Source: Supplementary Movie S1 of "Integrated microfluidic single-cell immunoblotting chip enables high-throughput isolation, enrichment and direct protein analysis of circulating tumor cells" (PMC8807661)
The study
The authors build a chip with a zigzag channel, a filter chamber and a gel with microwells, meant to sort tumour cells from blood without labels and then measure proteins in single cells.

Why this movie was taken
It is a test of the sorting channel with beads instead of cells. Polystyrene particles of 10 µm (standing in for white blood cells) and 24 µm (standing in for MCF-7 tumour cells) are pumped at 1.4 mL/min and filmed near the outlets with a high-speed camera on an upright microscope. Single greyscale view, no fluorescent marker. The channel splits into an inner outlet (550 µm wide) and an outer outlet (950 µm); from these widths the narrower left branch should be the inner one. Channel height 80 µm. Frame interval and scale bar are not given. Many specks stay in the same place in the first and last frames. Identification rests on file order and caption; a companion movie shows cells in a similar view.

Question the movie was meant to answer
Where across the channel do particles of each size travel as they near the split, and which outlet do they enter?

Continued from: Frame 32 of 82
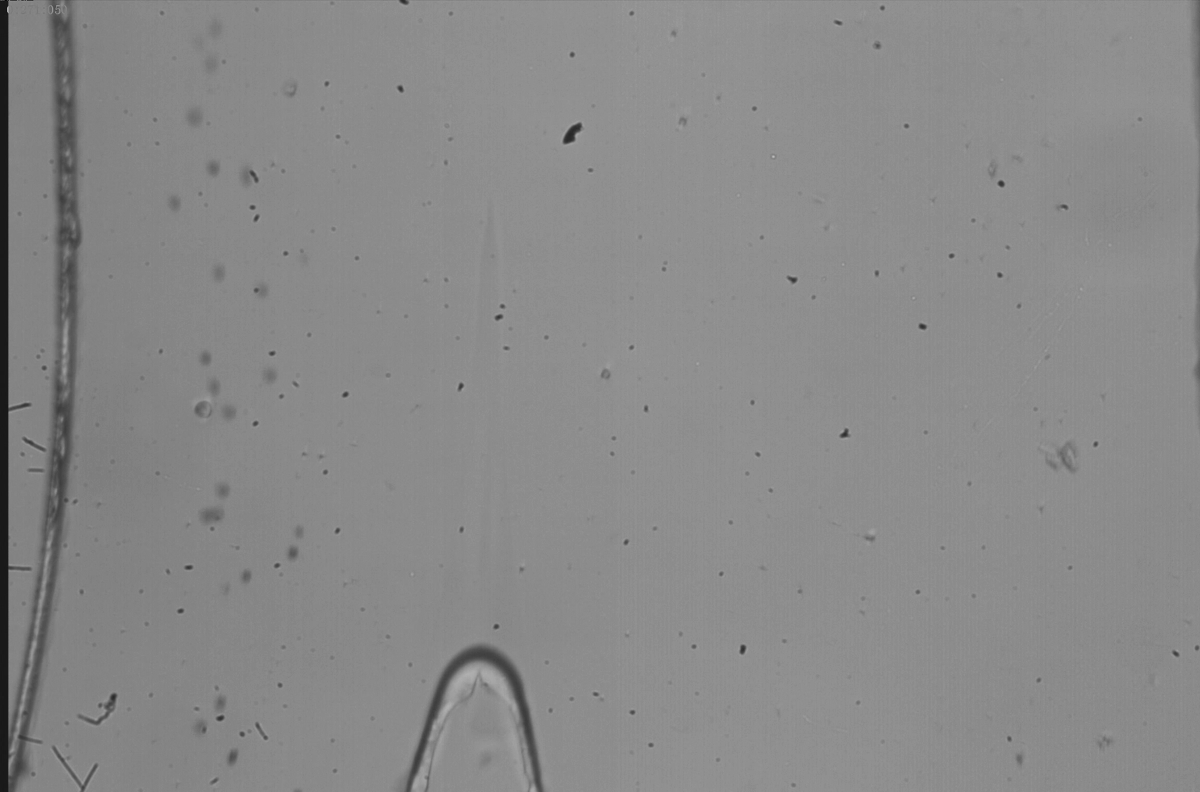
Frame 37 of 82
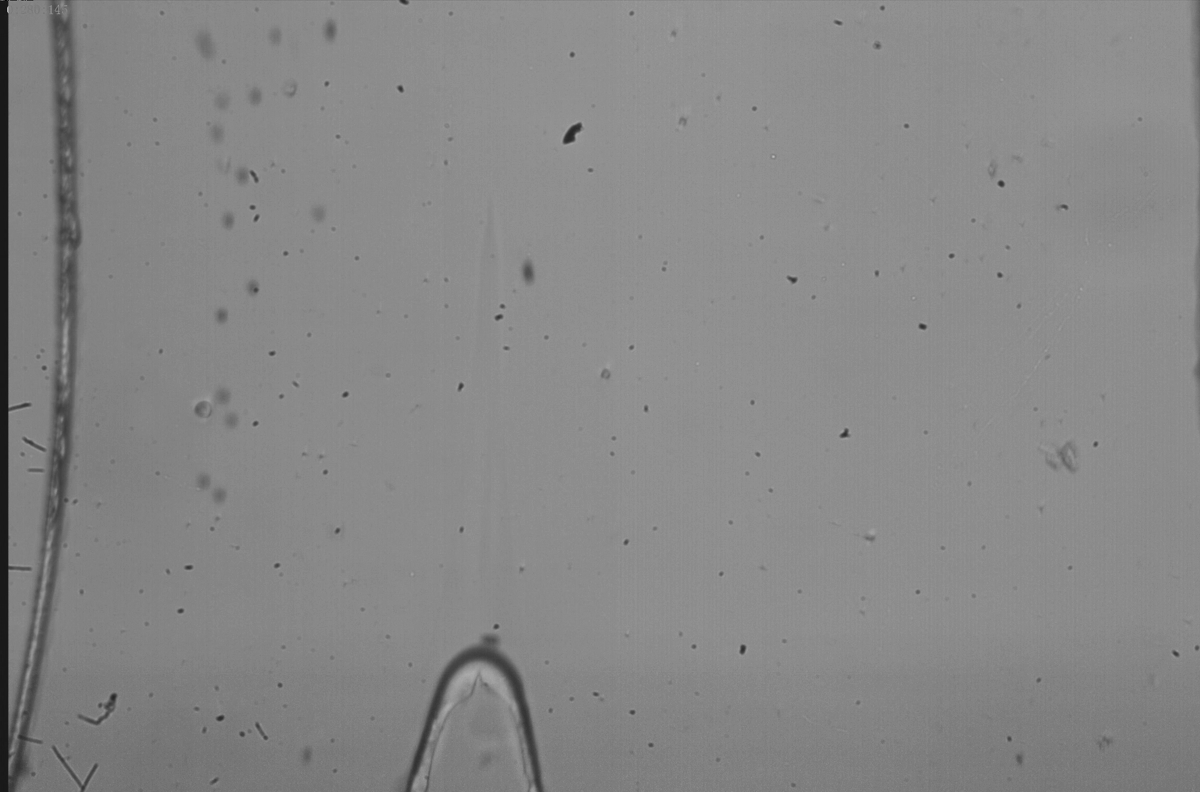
The flow has now marked its own dividing streamline. One dark stray, entering well inward of the divider's line, drifted steadily outward and reached the tip almost head-on. It covered less distance at each step, slowing by roughly 40% overall, and now appears flattened sideways just above the tip's outer shoulder. This is what a bead near a stagnation point should do: forward flow dies against the wall and sideways flow takes over. Its lean suggests the outer branch, but it has not yet passed and could be touching the wall. A stray that started nearer the inner wall instead entered the inner branch, so the two fates bracket the divide.

A second dark bead has just come through outward of the tip's line, moving faster and drifting outward, probably bound for the outer branch. It is no wider than the lane beads, so it is probably a 10 µm bead outside its lane rather than a large one. The dense inner group meanwhile emptied into the inner branch, and after a gap a new group follows in the same lane.

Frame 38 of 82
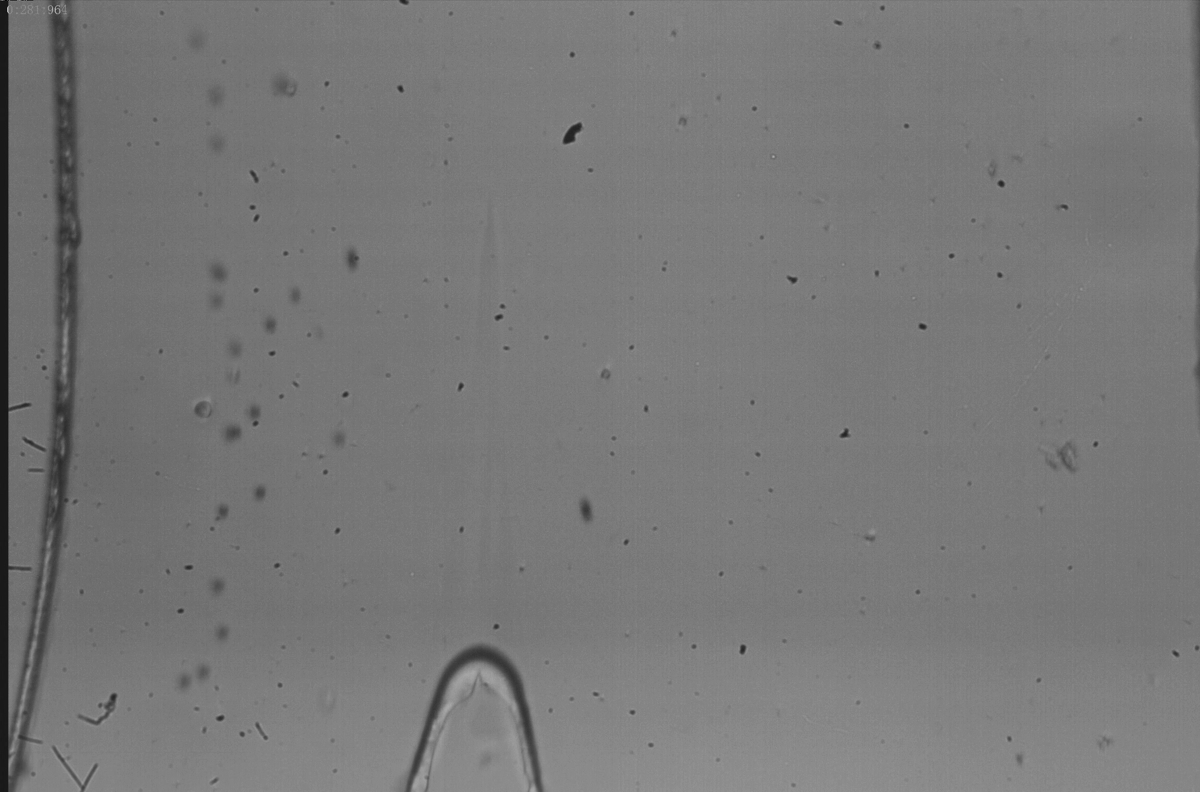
The flow has cleared the dividing tip: the bead that stalled there is gone, so it was not permanently stuck. Sideways flow near the stagnation point probably carried it off, but its exit was not seen, so its outlet remains inferred. The second dark bead continued outward, shifting sideways by about a quarter of its downstream travel. It is now well outside the tip's line, leaving the outer branch as its likely route.

The inner lane stayed intact as it advanced. Its beads drifted slightly outward upstream, then those near the inner branch's mouth turned back toward the wall and generally travelled less far, consistent with the earlier fanning and slowing. An elongated body upstream appears to have resolved into two beads in file, probably overlapping beads at different depths rather than a doublet, though that match is tentative.

The rest of the outer half shows only stationary debris; the overall dimming carries no flow information. No large bead is crossing, so this step does not test separation by size.

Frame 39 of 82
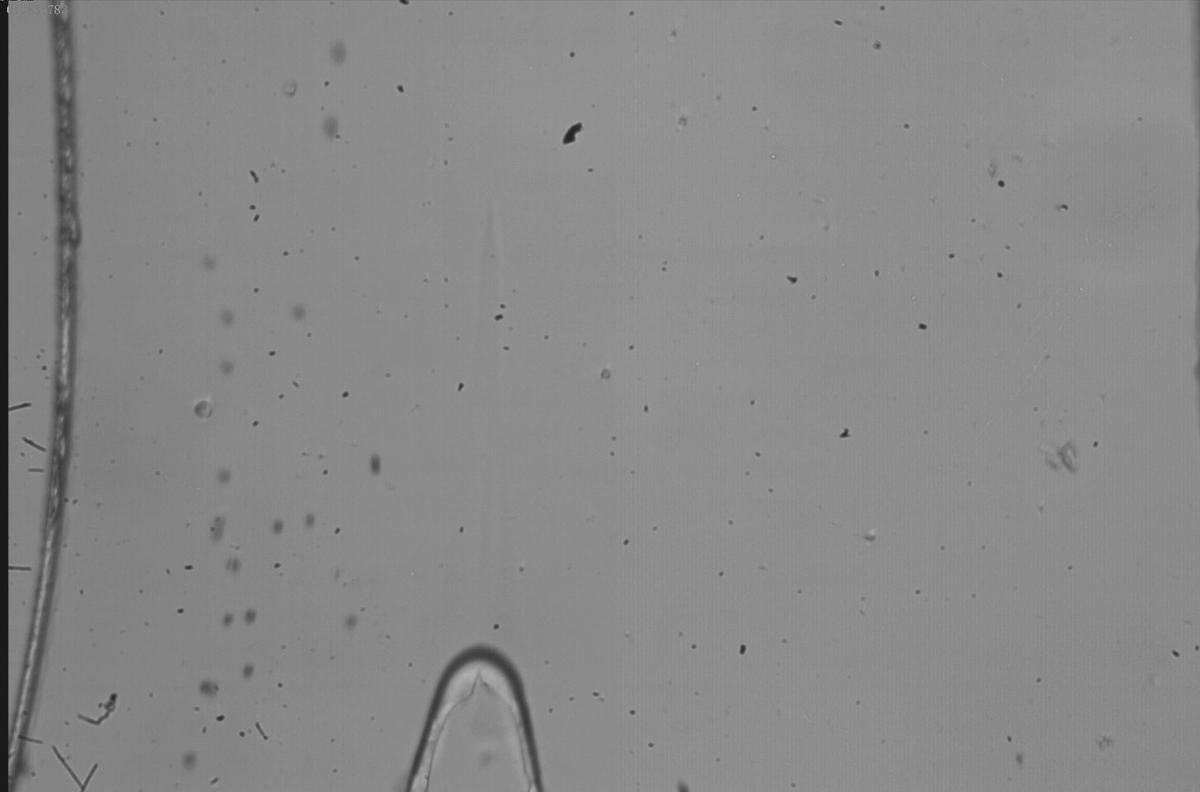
The outer branch has taken the second dark bead, confirming the route I inferred. It is now leaving the view well clear of the divider's outer face, having shifted sideways by about a third of its downstream travel, up from a quarter. It also covered roughly a third more distance than beads upstream in the inner lane, as expected where the stream fans into the branch drawing more flow. Being no wider than the lane beads, it is probably a white-cell stand-in reaching the tumour-cell outlet.

The inner lane meanwhile slowed as it entered its branch: beads near the mouth travelled about a fifth less than those upstream and turned toward the wall. One stray has drawn level with the divider on its inner side. Another behind it drifted outward but remains inward of the tip, so it will probably follow.

Within the lane, two close beads appear to have roughly doubled their spacing, again suggesting different depths. Behind it a gap has opened, with only two new bodies entering, both farther toward mid-channel. The outer half shows no other moving bead.

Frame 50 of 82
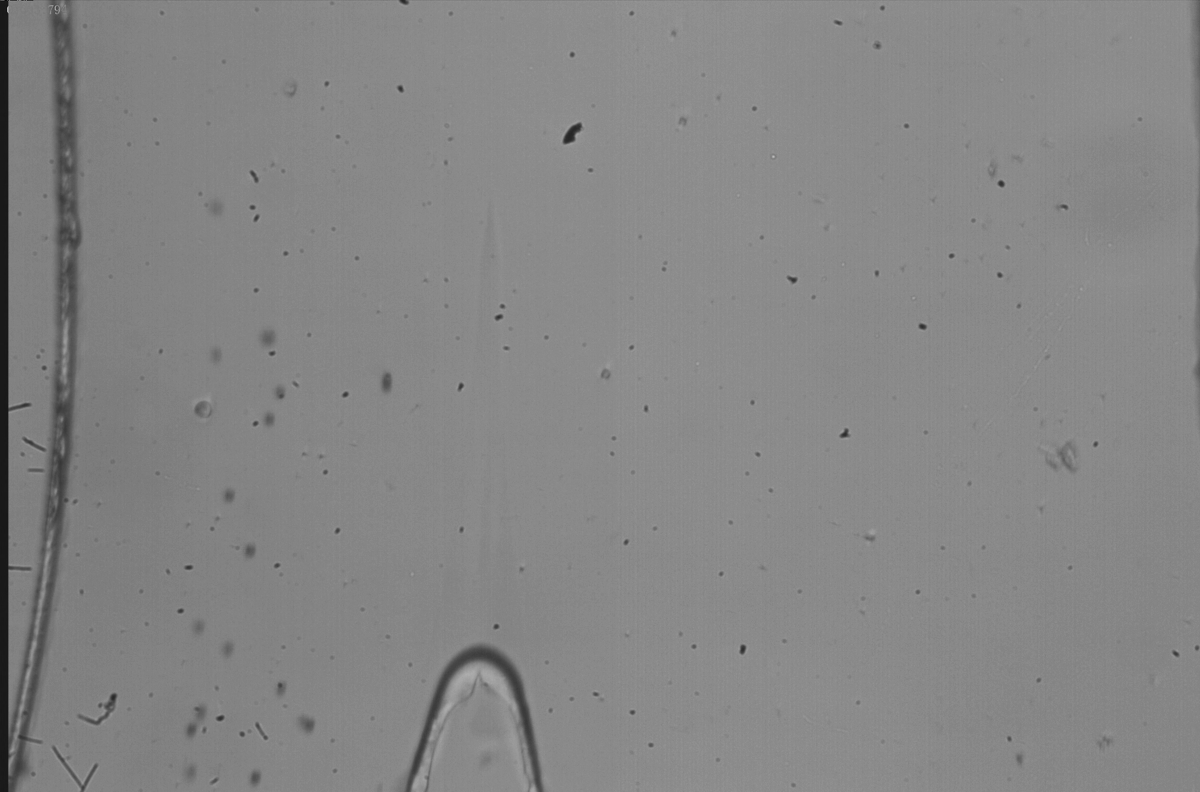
The sorter now shows separation by size. Three large bodies passed singly across the outer half, nearly twice as wide as the inner-lane beads, and all three were followed to the outer branch's mouth. They enter near mid-width and drift outward along almost the same curve, so they too hold a preferred lateral position. They cover about a fifth more distance per step than upstream lane beads.

These are probably the 24 µm beads, with the crowded inner lane made of the 10 µm beads. All three share the faint two-lobed look of the earlier broad body, which is better explained by imaging of single beads than by doublets. Inertial lift and secondary flow upstream probably set the two lanes; the split only collects them. Simulations of smaller beads in a zigzag channel likewise send large particles toward the centreline and small ones toward the side walls (PMC6851121).

The inner lane emptied and refilled, still entering the inner branch. However, one small stray beginning inward of the tip most likely slipped to the outer branch, so small particles can contaminate the large-bead outlet. The current stray is close to the divide. Large beads are absent at this moment, reflecting their sparse supply.

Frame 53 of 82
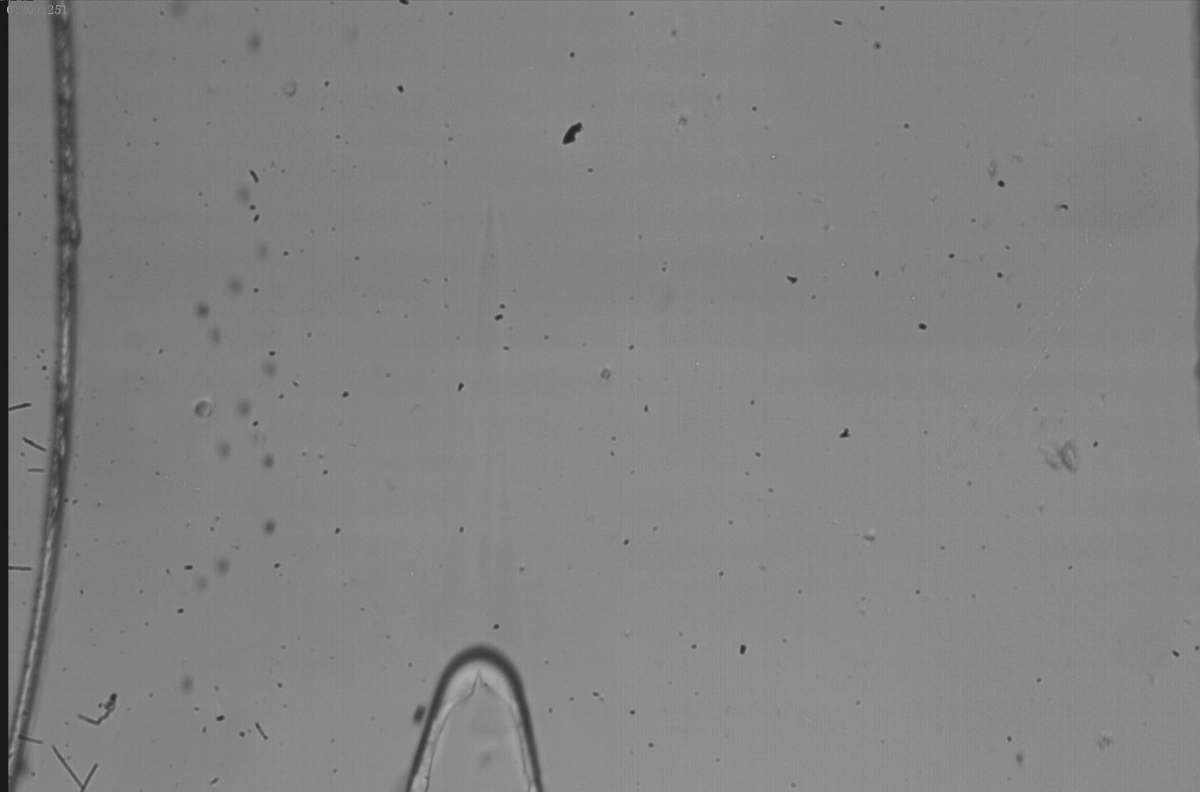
The small stray has now marked the divide from its inner side. It drifted outward until it reached the tip's inner shoulder, then reversed its sideways motion and slid down the divider's inner face toward the inner branch. Its steps shrank to about half and then a third of the first. Three lane beads that began nearly abreast of it covered a similar distance at first, then kept most of their pace and left by the inner branch. The slowing is therefore local: flow stalls where the stream splits and drags along the wall. The bead probably passed very close to the divider, but contact cannot be judged. Unlike the earlier small stray, it was not lost to the outer branch, so slight differences in starting position decide these fates.

The inner lane meanwhile drained, leaving a gap, then refilled with about fifteen beads in the same position, all within its catchment. No large bead is recognisable crossing the outer half, so this interval adds no new evidence about size separation.

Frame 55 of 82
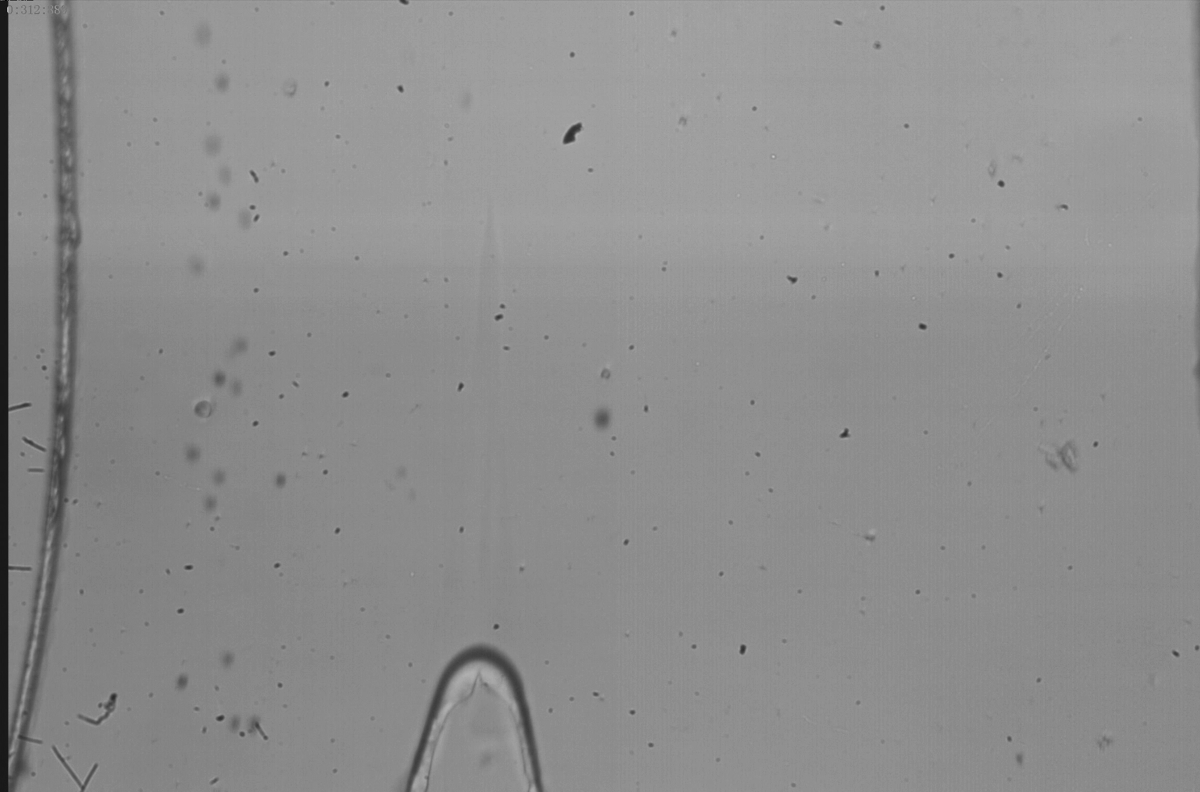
The sorter is now carrying a bead on each route at once. A dark body entered outside the divider's line and moved downstream with outward drift of about a fifth of its travel, so it is bound for the outer branch, although its exit is unseen. It is only about a third wider than a typical lane bead, far short of the nearly twofold width of the clearly large bodies, and it narrowed slightly as it darkened. It is therefore probably a defocused 10 µm bead outside its lane, or perhaps a small cluster, rather than a 24 µm bead. Its route lies between the divider's line and the path those large bodies took. It travelled only slightly farther than many lane beads, so speed is a weak clue to size here.

The small bead on the divider's inner face kept sliding down and left through the inner branch, so it did not stick. The newest lane beads ride nearer the wall in a tighter file. Meanwhile, two faint strays between lane and divider drifted outward while closing their gap, as beads at different depths might. Another faint stray has entered almost on the divider's line and will probably go outward, so contamination of the large-bead outlet remains possible.

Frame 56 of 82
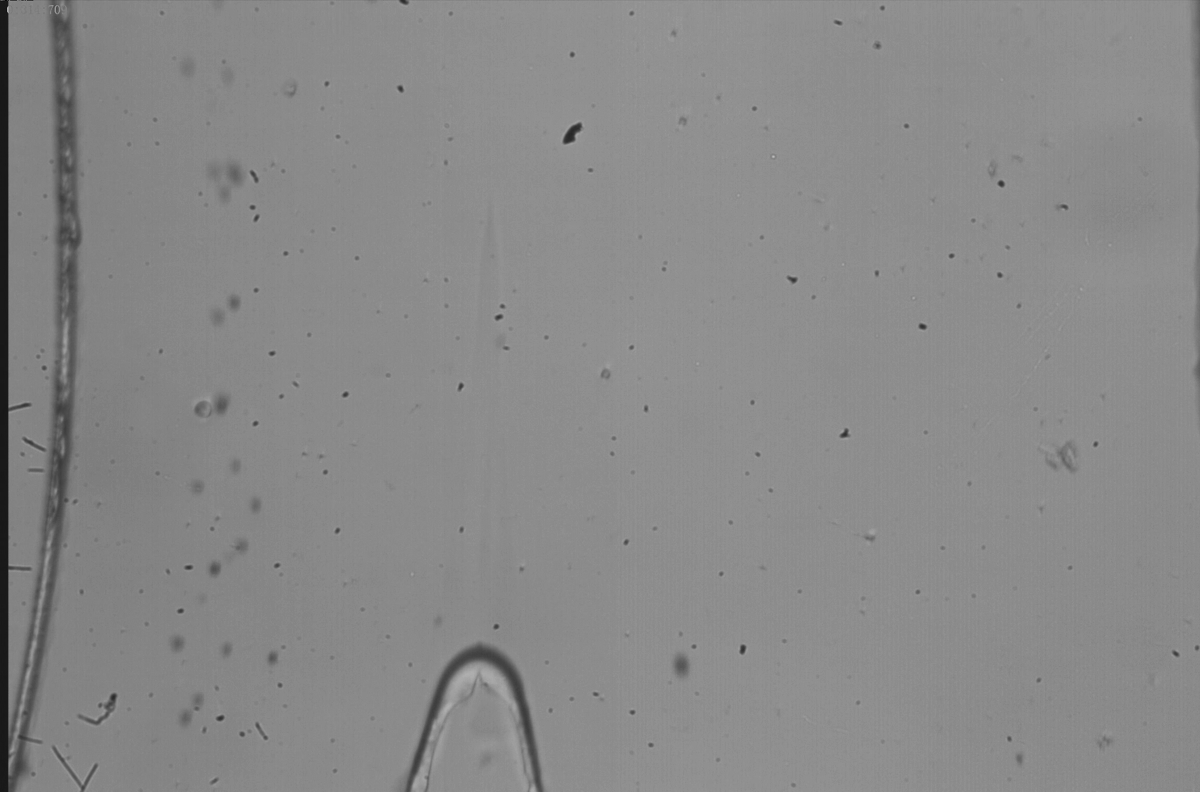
The split has now committed the dark body outside the divider's line to the outer branch: it is abreast of the divider tip and well clear of the outer face. Its sideways shift rose from about a fifth to a third of its downstream travel, as streamlines fan toward the wider branch. It now looks only about a quarter wider than a typical lane bead and has kept narrowing as it sharpened, so it is most likely a 10 µm bead contaminating the large-bead outlet.

The faint stray that entered almost on the divider's line covered nearly the same downstream distance as this darker body and drifted just outside the tip's line. It will probably follow outward, and it fits speed reflecting position in the flow. Of the two faint strays nearer the lane, one is recognisable, now at the tip's inner shoulder and close to the divide; the other may overlap it or have faded from focus.

Inner-lane beads stayed within their catchment, generally slowing near the mouth. Three bunch together upstream with differing sharpness, so they may ride at different depths rather than touch.

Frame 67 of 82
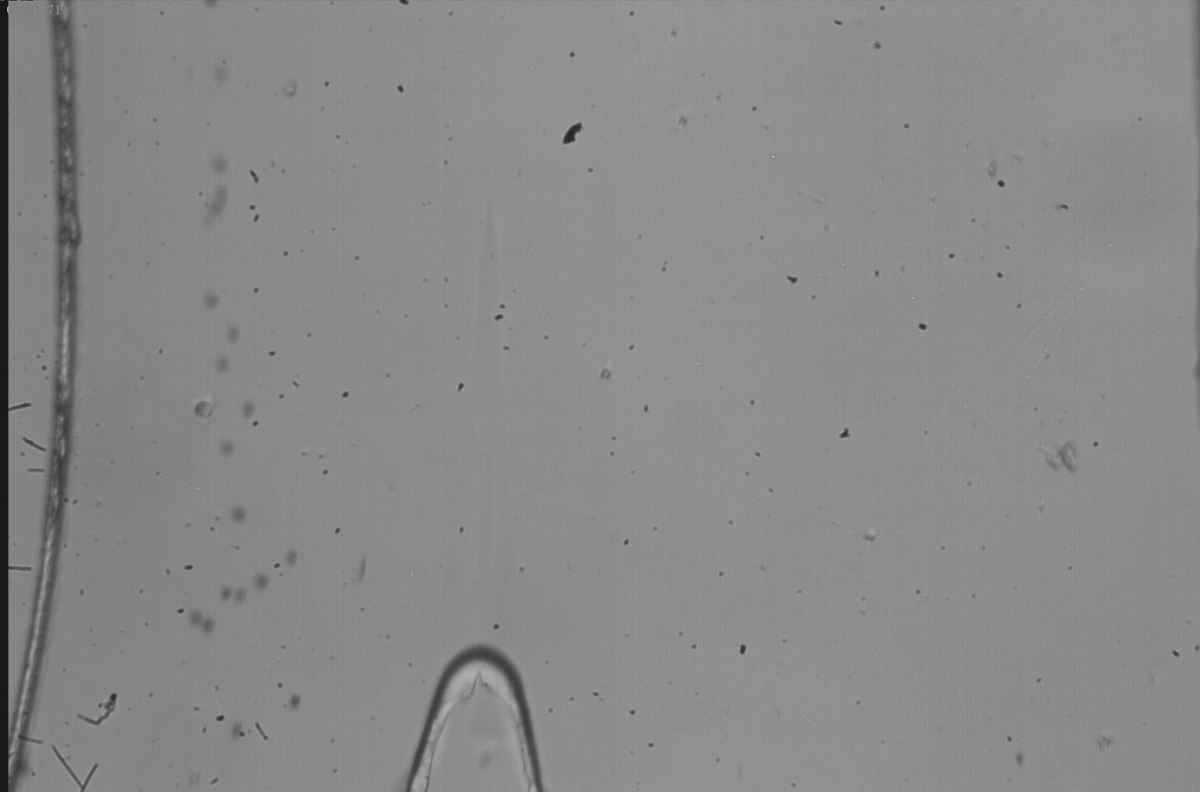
The stream has again carried particles from inward of the divider into the outer branch. Two dark bodies followed one another between the inner lane and the tip's line; the leader reached the tip's outer shoulder, and shortly afterwards one dark body was descending the divider's outer face. At the travel rate of neighbouring beads it is most likely the trailing one, having crossed the tip's line as the wider branch drew its streamline outward, with the leader already gone ahead. Both are as narrow as lane beads, so they are probably 10 µm beads contaminating the large-bead outlet.

The inner side of the divider shows how flow dies at a wall. The faint stray at the tip's inner shoulder crept down the inner face for six frames at about an eighth of lane speed, never passing outward. It must have been riding in the slow layer against the divider.

The inner lane thinned, then refilled with roughly twenty beads, now in a narrow file upstream and an oblique row near the mouth, all within the inner catchment. A faint, elongated body between lane and divider could be a smeared stray or debris. No large bead crossed the outer half, so the size rule gains no firm support.

